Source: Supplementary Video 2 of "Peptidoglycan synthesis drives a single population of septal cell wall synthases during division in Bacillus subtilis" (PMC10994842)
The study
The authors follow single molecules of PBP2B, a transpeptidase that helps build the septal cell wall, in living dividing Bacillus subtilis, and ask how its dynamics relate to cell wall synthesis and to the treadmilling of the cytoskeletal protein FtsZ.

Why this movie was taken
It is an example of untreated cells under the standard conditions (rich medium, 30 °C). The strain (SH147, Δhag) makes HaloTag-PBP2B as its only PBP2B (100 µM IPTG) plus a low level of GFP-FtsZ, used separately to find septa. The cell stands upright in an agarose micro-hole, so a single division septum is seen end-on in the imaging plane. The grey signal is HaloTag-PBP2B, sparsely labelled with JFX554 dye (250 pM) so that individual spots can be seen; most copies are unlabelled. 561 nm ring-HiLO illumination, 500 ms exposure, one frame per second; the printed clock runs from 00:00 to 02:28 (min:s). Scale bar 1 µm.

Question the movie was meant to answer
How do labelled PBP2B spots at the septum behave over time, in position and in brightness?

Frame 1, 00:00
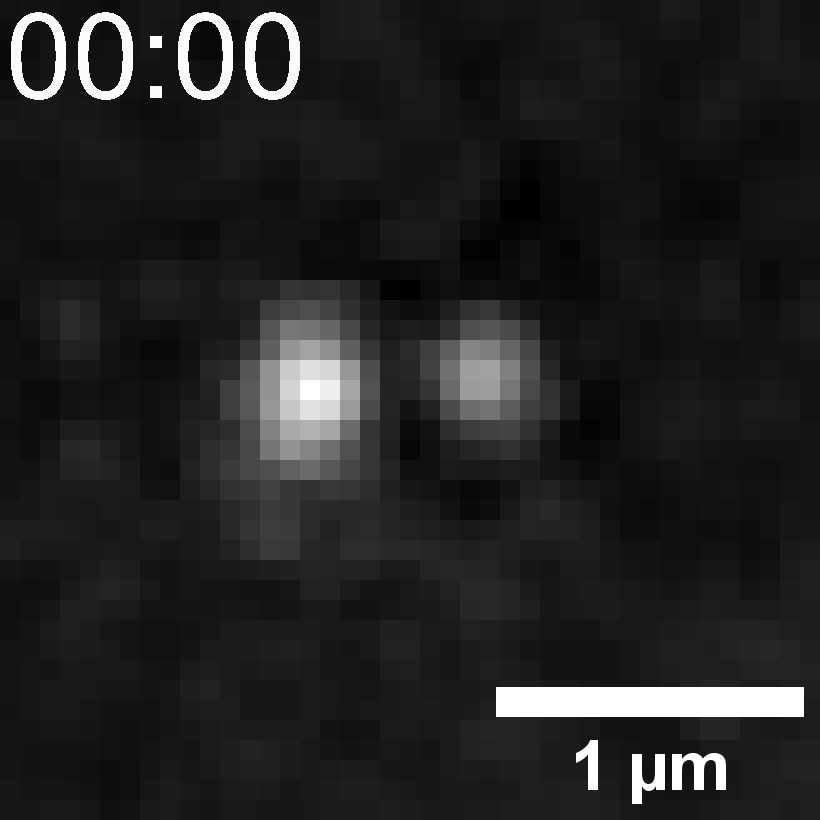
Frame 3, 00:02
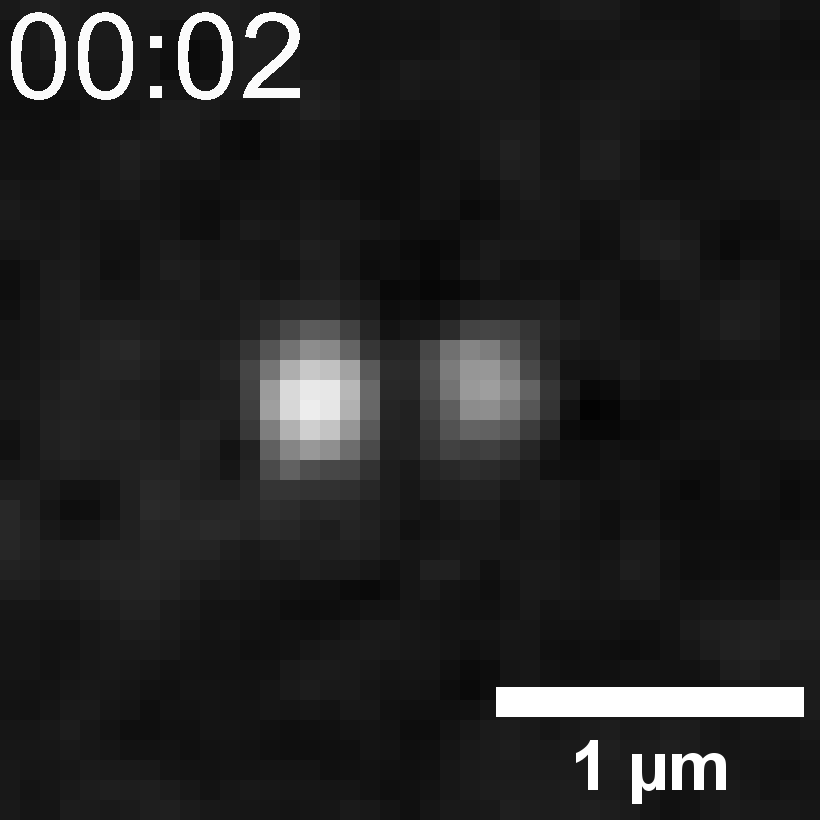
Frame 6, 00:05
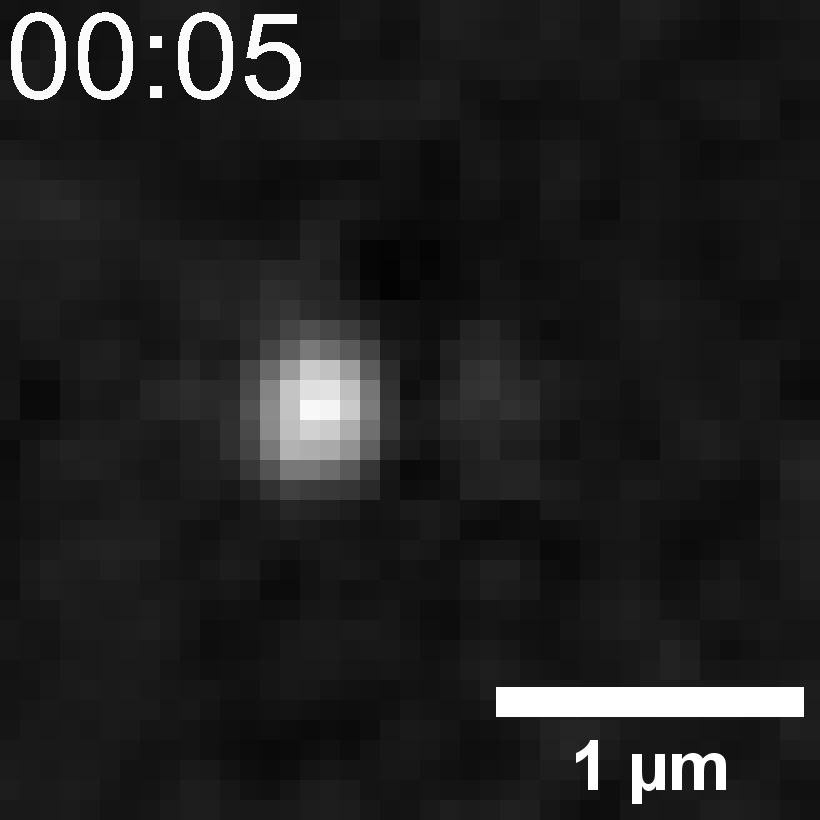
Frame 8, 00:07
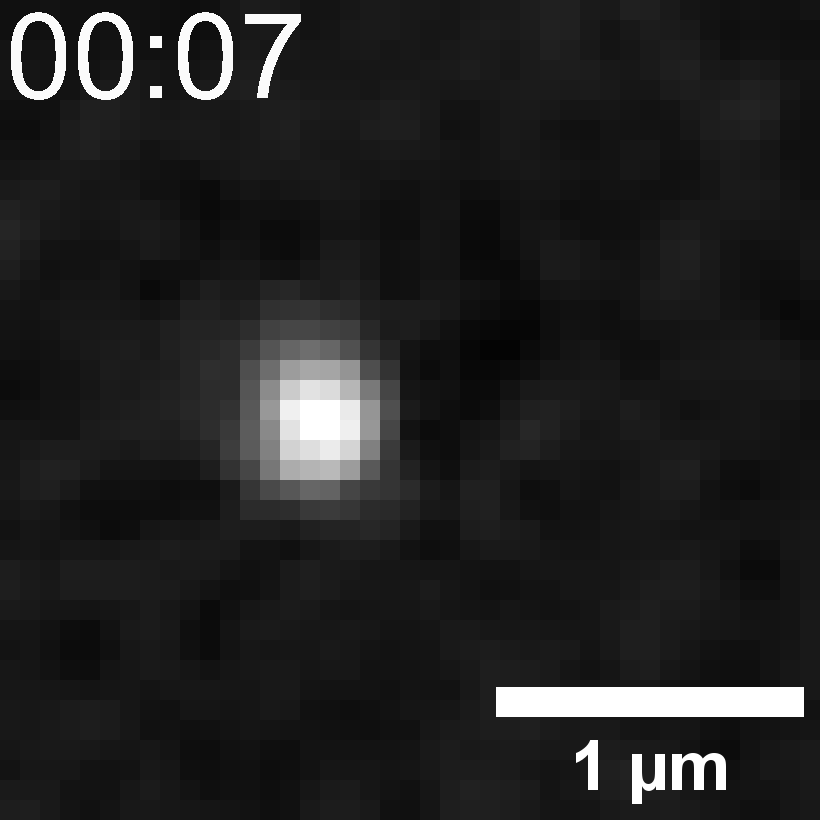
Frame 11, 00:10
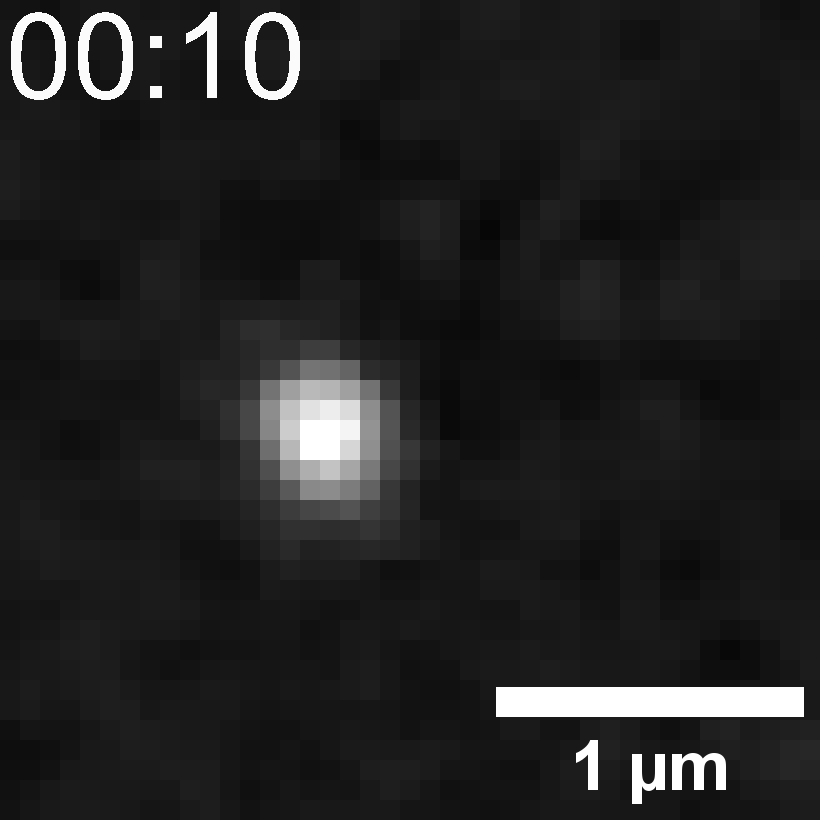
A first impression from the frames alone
One bound PBP2B complex reverses twice without unbinding, running at similar speed both ways and staying within about half of the ring. Frames: the spot runs about 190 nm one way, turns at about 00:17, retraces its line, pauses, continues about 400 nm round the arc, turns again at 01:17-01:18 and is heading back when its signal fails. Run speeds are about 9-18 nm/s in both directions. It covers about 1 µm in total but ends only about 0.3 µm from its start. Established: peptidoglycan strand synthesis is directional, and FtsZ filaments treadmill one way, so one synthase on one strand or filament should not retrace its path. Side-wall complexes in B. subtilis do pause and reverse (PMC11208587). Inference: the bound unit can switch between opposed drivers, for example opposed synthases in one complex, a new strand, or an oppositely directed FtsZ filament. Net displacement or a single mean speed would hide this.

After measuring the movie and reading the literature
Division enzyme spot reverses twice, already marked
A glowing cell-wall-building complex at the division ring moves back and forth at similar speeds, which is real, but the source paper already plots this very track, marks both turns with arrows and offers the same tug-of-war explanation.

The cause of the turns and direct drift in this movie could not be tested; the turns themselves could. I tracked the long-lived PBP2B spot in every frame from 1 to 91, with about 6 nm noise. It follows a circle of radius 236 nm. It runs at about 13 nm/s one way, turns at 16-17 s, comes back at about 12 nm/s, pauses from about 38 to 47 s, continues at about 14 nm/s, turns again at 78-79 s, and returns at about 15 nm/s until the signal is lost. It travels about 1.05 µm and ends 0.3 µm from its start. The first reader's description is accurate for this one track. The claim of half the ring holds for the fitted circle; the diffuse signal gives a wider one.

Is it one complex? Brightness halves at about 19-21 s, so two labelled copies were present at the first turn and one at the second. The spot does not lengthen at the first turn and no new spot arrives, so hand-over is unlikely, though crossings do occur in this system. Drift is unlikely because the path bends round a ring and reverses along it. Against that, a companion moved the same way in the first 5 s, and penicillin G spots wander up to 131 nm. The second turn, after a 441 nm leg, is therefore the safer of the two.

Of five other movies, one shows a clear long reversal: untreated Video 1, at +16, -13, +16 nm/s. None of five tracks in two penicillin G movies does, nor the single long PC190723 track. Video 11 could not be scored. These counts give no rate.

An FtsZ filament of opposite direction is a poor candidate: FtsZ moves at 44 nm/s in the same conditions, and processive motion survives arrest of treadmilling. Opposed synthases fit best, but a restart on a new strand is not excluded. This is inference.

The finding is not new. The lower kymograph of Fig. 1c matches this track and has blue arrows on both turns; Fig. 4a shows it with its intensity. The text gives 29% of processive segments ending in a change of direction, and the Discussion proposes opposed synthesis proteins. PMC11208587 develops that model for the side wall, and PMC10994846 reports similar switching in S. aureus. The close retracing is left, from one track.

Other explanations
1. One synthase ends a strand and restarts in the other direction, with no opposed partner: about 0.30. Not separable here from opposed synthases.
2. Switch to an oppositely directed FtsZ filament: about 0.07. Against: 12-15 nm/s here versus 44 nm/s for FtsZ in the same conditions; processive motion persists with treadmilling arrested. For: mean speed falls to 8.1 nm/s without treadmilling, so some dependence exists, and FtsZ was not imaged here.
3. Hand-over or crossing of two molecules: about 0.05. Extended Data Fig. 3 shows that crossing and merging tracks do occur. Against: no lengthening at the first turn (wmax 2.1-2.3 blocks, frames 17-19), no arriving spot, and the second turn occurs at one-copy brightness. The first turn is the weaker case, within 3 s of the halving.
4. Stage drift or cell rotation: about 0.03. For: the companion moved 81 nm the same way in the image in frames 1-5 while the main spot moved 34 nm; paired spots share some motion over 10 s (correlation 0.12-0.41 in three movies), and Video 1's dim-moving spot wobbled about 100 nm. Against: the path bends round a ring and reverses along it, and penicillin G spots stay within 68-131 nm. That is about as large as the first legs' lower scale (189 nm), so the second turn, after a 441 nm leg, is the safer one.

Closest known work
Nearest is the source paper itself, PMC10994842 (opened): the same track, the same turns, the same explanation. Left as unstated in the passages read: the close retracing of the line and the limited arc, from one track.
PMC11208587 (opened at passages): B. subtilis elongasome; 51% of processive events end in reversal or pause, regulated by RodA level, tug-of-war model. Same behaviour, different machine (side wall, MreB-bound).
PMC10994846 (opened at passages): S. aureus FtsW/PBP1/DivIB; a fraction of molecules switch between clockwise and counter-clockwise motion (Fig. 2). Same behaviour, different species.
PMC6386697 (opened at passages): S. pneumoniae; the passages seen describe FtsZ moving in both directions, not reversal of one synthase.

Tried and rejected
Drift from the diffuse ring with the spot masked: a positive control recovered an imposed shift of (2, -2) blocks as (1.98, -1.97) on the spot-free frames, but in windows with the spot present several fits ran to their bounds, so this gives no drift measurement for the turns. An earlier attempt stopped on an error. Spot-free frames moved 0.5-0.6 blocks (about 30-40 nm) per axis between 93-120 and 120-149. Video 11 reversal rejected because of the crossing. Breaks in penicillin G tracks (5 to -7 nm/s in a check, range up to 131 nm) and Video 1 track 0 (12 to -13 nm/s for about 8 s each, range 253 nm) look like wobble or brief steps; the latter shows that short runs near processive speed can occur in a spot that is otherwise still, so short breaks are not interpreted.

